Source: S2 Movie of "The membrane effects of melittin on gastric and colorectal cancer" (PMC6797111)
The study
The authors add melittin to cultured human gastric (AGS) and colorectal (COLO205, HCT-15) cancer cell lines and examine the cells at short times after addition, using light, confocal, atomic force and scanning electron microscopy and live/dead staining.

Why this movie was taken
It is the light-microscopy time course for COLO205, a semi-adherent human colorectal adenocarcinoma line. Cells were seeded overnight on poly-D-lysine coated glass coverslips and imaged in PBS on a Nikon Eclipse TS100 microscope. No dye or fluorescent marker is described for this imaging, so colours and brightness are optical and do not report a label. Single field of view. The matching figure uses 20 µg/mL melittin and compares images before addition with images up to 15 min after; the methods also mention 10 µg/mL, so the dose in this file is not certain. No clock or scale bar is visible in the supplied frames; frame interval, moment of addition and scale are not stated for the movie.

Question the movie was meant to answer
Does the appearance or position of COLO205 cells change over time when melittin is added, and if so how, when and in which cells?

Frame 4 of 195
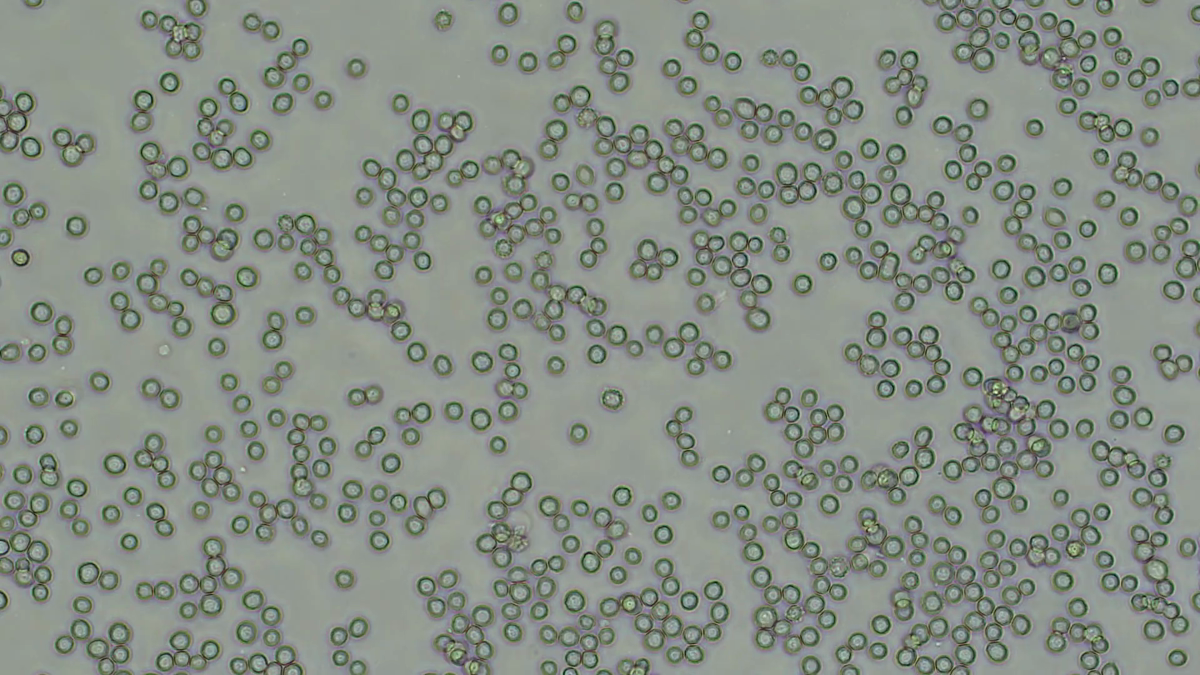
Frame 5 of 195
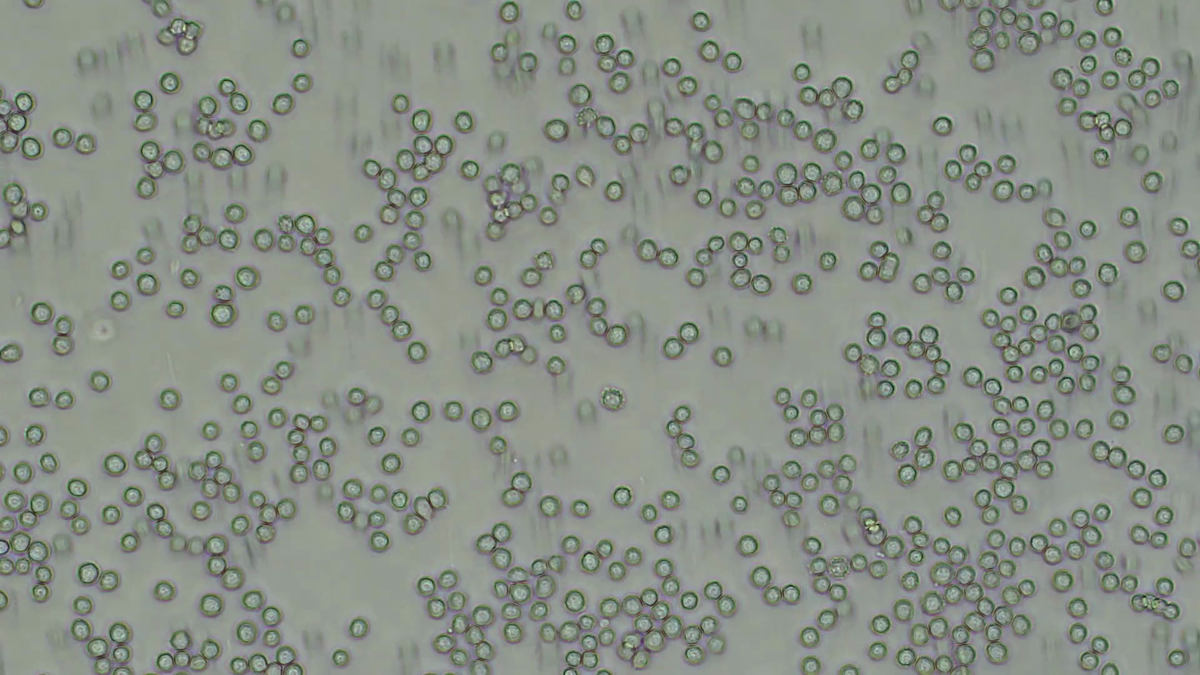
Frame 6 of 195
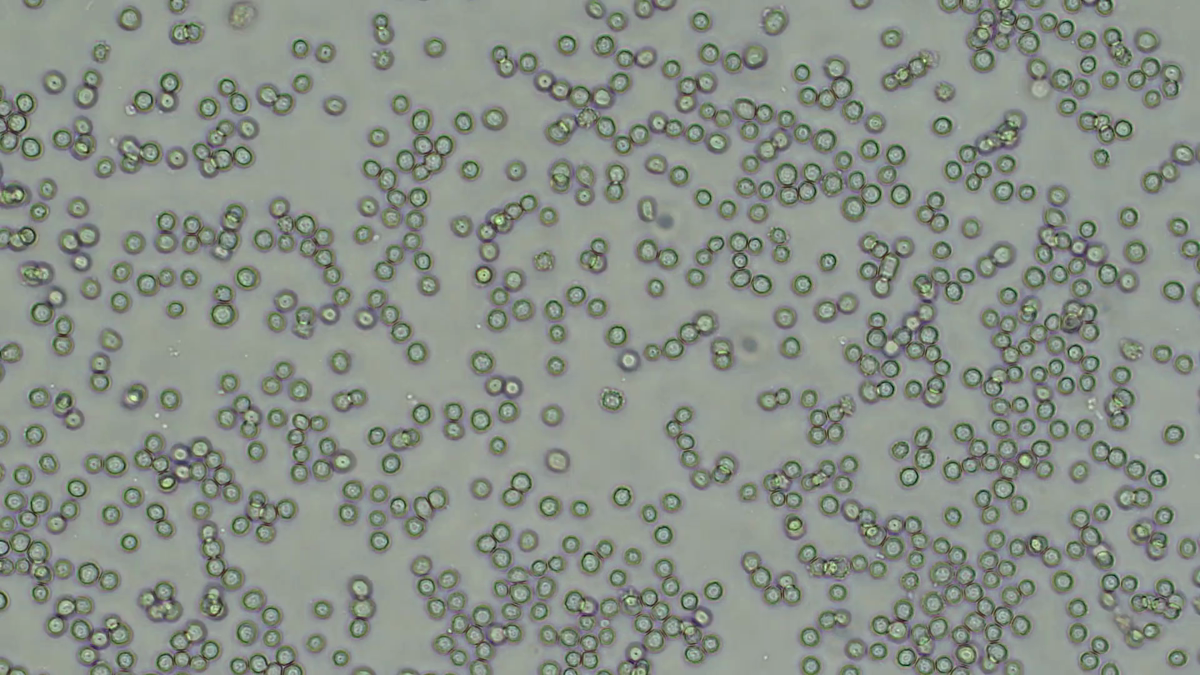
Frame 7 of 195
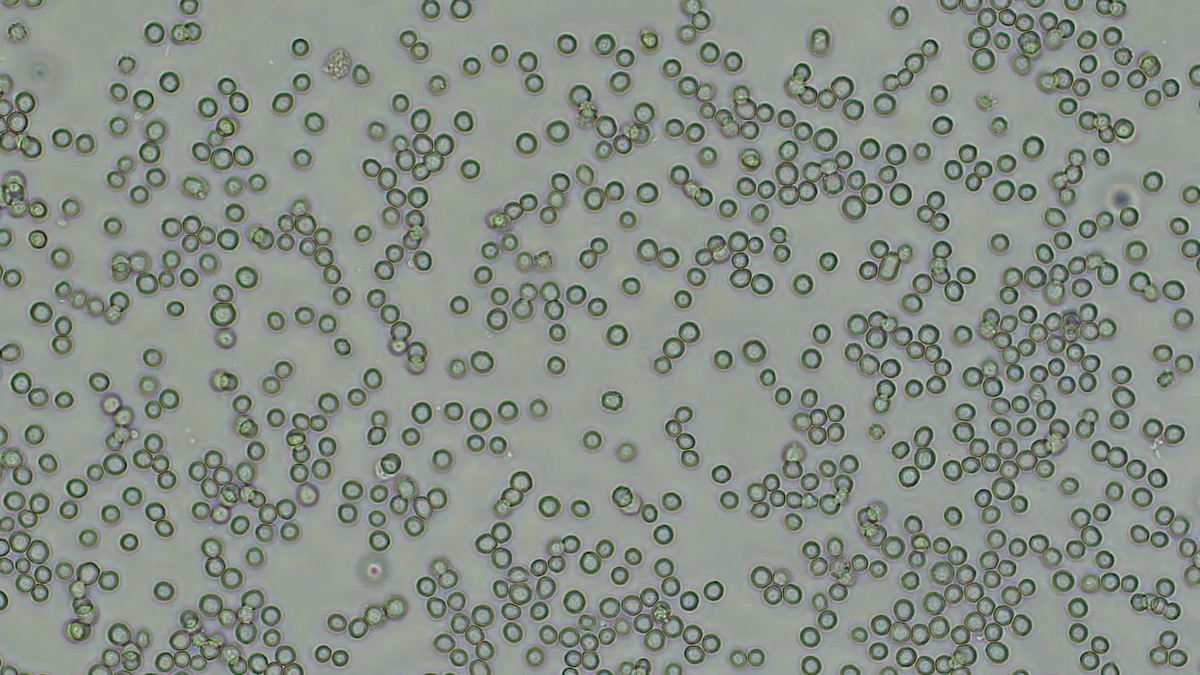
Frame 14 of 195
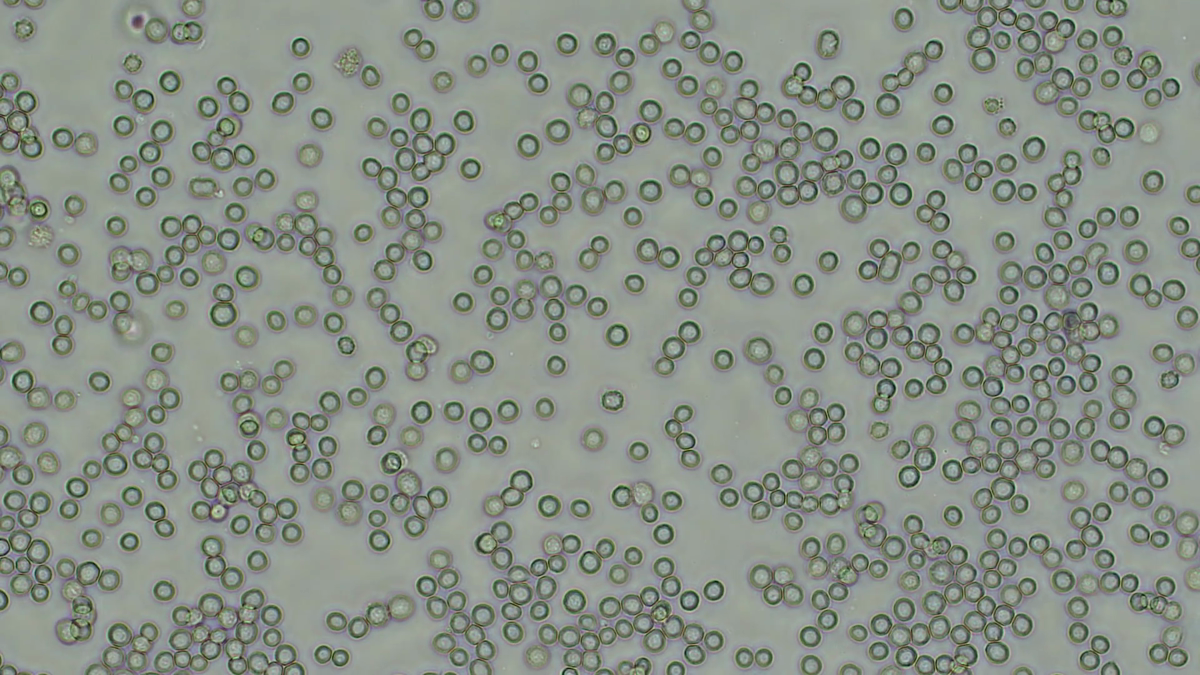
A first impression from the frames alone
The first cells to turn pale may be mostly newly settled ones rather than anchored ones. Seen: at frame 12 several of the earliest pale, granular discs in the left close-up lie where frame 5 or 6 shows no cell. At least one of these sites holds a dark-rimmed cell at frame 7, which is pale by frame 12. Most anchored cells traceable to frame 1 still have dark rims at frame 12; some pale by frame 14. Inference: history of suspension may set the delay. A suspended cell exposes its whole surface and may pass through poorly mixed, concentrated peptide, whereas an attached cell hides part of its membrane. Alternatively, weakly attached cells were already compromised, were damaged by shear, or arrived already pale. The notes treat newcomers mainly as a counting nuisance and never compare their fate with that of anchored cells.

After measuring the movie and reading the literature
Resettled cells: few early palers, then little difference
In one movie of colon cancer cells given bee-venom peptide, cells washed loose and resettled were over-represented among the first few to turn pale (9 of 146, against 5 of 484 that stayed put), but within a few frames the two groups were close, and the cause cannot be told from the movie.

What is missing comes first. Cause cannot be tested here: there is no flow-only control, no peptide or permeability label and no second COLO205 light movie. Everything below is one field.

Melittin makes COLO205 cells lose their dark rim, swell and turn pale and granular. The first reader proposed that cells washed loose and resettled pale before those that stayed anchored. The raw sighting is sound: flow at frame 5, displaced cells at frame 6, settled by frame 7, and some arrivals at empty sites are dark at 7 and pale by 12.

I compared 146 arrivals with 484 anchored cells, all dark-rimmed at frame 8. Scored at fixed sites, arrivals seemed far faster (AUC 0.649), but that was inflated: arrivals drift out of the window. Following each cell gives 9/146 arrivals and 5/484 anchored pale by frame 12 (p 0.001), then 15 and 27 by frame 14, with medians 28.5 and 31.5 (AUC 0.538, p 0.16). A second rim measure gives AUC 0.535-0.597 by cut-off. In the named left region the early lead depends on cut-off, and anchored palers outnumber arrivals by frame 14.

Crowding delays paling (rho 0.21) and arrivals are less crowded, so I expected it to explain the excess. It does not: stratified by neighbours, the frame-12 excess remains in four overlapping measures (p <0.001 to 0.027), while the overall lead is clear in only one (p 0.003; others 0.053, 0.077, 0.41). Against the excess, isolated cells give 4/75 v 2/121 (p 0.21), and a blind reading of 48 + 48 isolated cells gives 8 v 3 (p 0.20).

So the excess is probably real in this movie, but small and brief. The blind panel offers one lead on cause: 6/48 arrivals and 0/48 anchored cells were ragged at frame 8 (p 0.03), which fits weakly attached or impaired cells being the ones that wash loose. Yet those ragged cells were not the early palers, and frame 8 is already after addition, so the peptide could have made them ragged. Fuller membrane exposure or a transient high dose in suspension also remains possible.

The other three movies opened cannot test this. The paper reports swelling, granulation and loosening, not paling by attachment history (Figs 1-4 and 6). Its closest result is HCT-15 clump edges responding first. Seven searches found no direct comparison. Interest is low: a handful of cells, unknown cause.

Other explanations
1. Suspension exposes more membrane or a stronger transient dose (about 20%). For: hazard excess only in frames 8-12 (6.2% v 1.0%); cut-off 0.7 gives an overall lead on one ring measure (p 0.003). Against: little lasting shift on the other three measures; local comparison P(arrival earlier) 0.547, CI 0.495-0.603. Peptide concentration is not imaged.
2. Small numbers, cut-off and tracking error (about 25%). For: fixed-site scoring clearly inflated the gap; isolated and blind comparisons are not significant. Against: the frame-12 excess appears in all four whole-field tracked measures. The tracker marks some crowded arrivals late, which would hide a lead.
3. Lower crowding of arrivals (about 10% as the whole cause). For: crowded anchored cells pale later (rho 0.21, p 3e-6), and 49/146 arrivals v 59/484 anchored had no neighbour. Against: the frame-12 excess survives stratifying by neighbours, p <0.001-0.027.
4. Most early arrivals entered already pale: not supported; scored cells had dark rims at frame 8, though 2 of 48 blind-panel arrivals looked pale then.

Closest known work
PMC6797111 (source; opened) is nearest: HCT-15 cells at clump edges are affected before the centre, put down to diffusion. Same: timing depends on a cell's situation. Differs: clump position, not anchored v resettled single cells. Left as new: only the small frame-12 excess of resettled COLO205 cells.
PMC5596576 (opened by keyword): melittin lytic death in macrophages; returned passages make no attached v suspended comparison.
PMC9147762 (opened by keyword): cholesterol and melittin pore activity; no match for suspension, detach, adherent or single cell.
PMC5571175 (abstract only): real-time refractive-index imaging of melittin on red cells.
Seven searches found no direct comparison; they match titles and abstracts only, so absence is weak evidence.

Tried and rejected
Fixed-site timing (AUC 0.649, p 4e-8): rejected because arrivals move (18% more than 6 px over frames 8-77) and dark cells were scored as paled.
Crowding as the main explanation, which my first draft favoured: rejected as sufficient for the frame-12 excess by the stratified test.
Logistic models: fixed-site version positive; tracked version had intervals including zero for 10 of 12 arrival coefficients, exceptions being the 0.7 ring cut-off at frames 14 and 21.
Yellow-interior detector for early pale cells: mostly found overlapping cells, no usable count.
A check returned nothing; rerun in lighter form as a check.
My blind reading was by one reader on 96 cells and could not have seen a small effect.

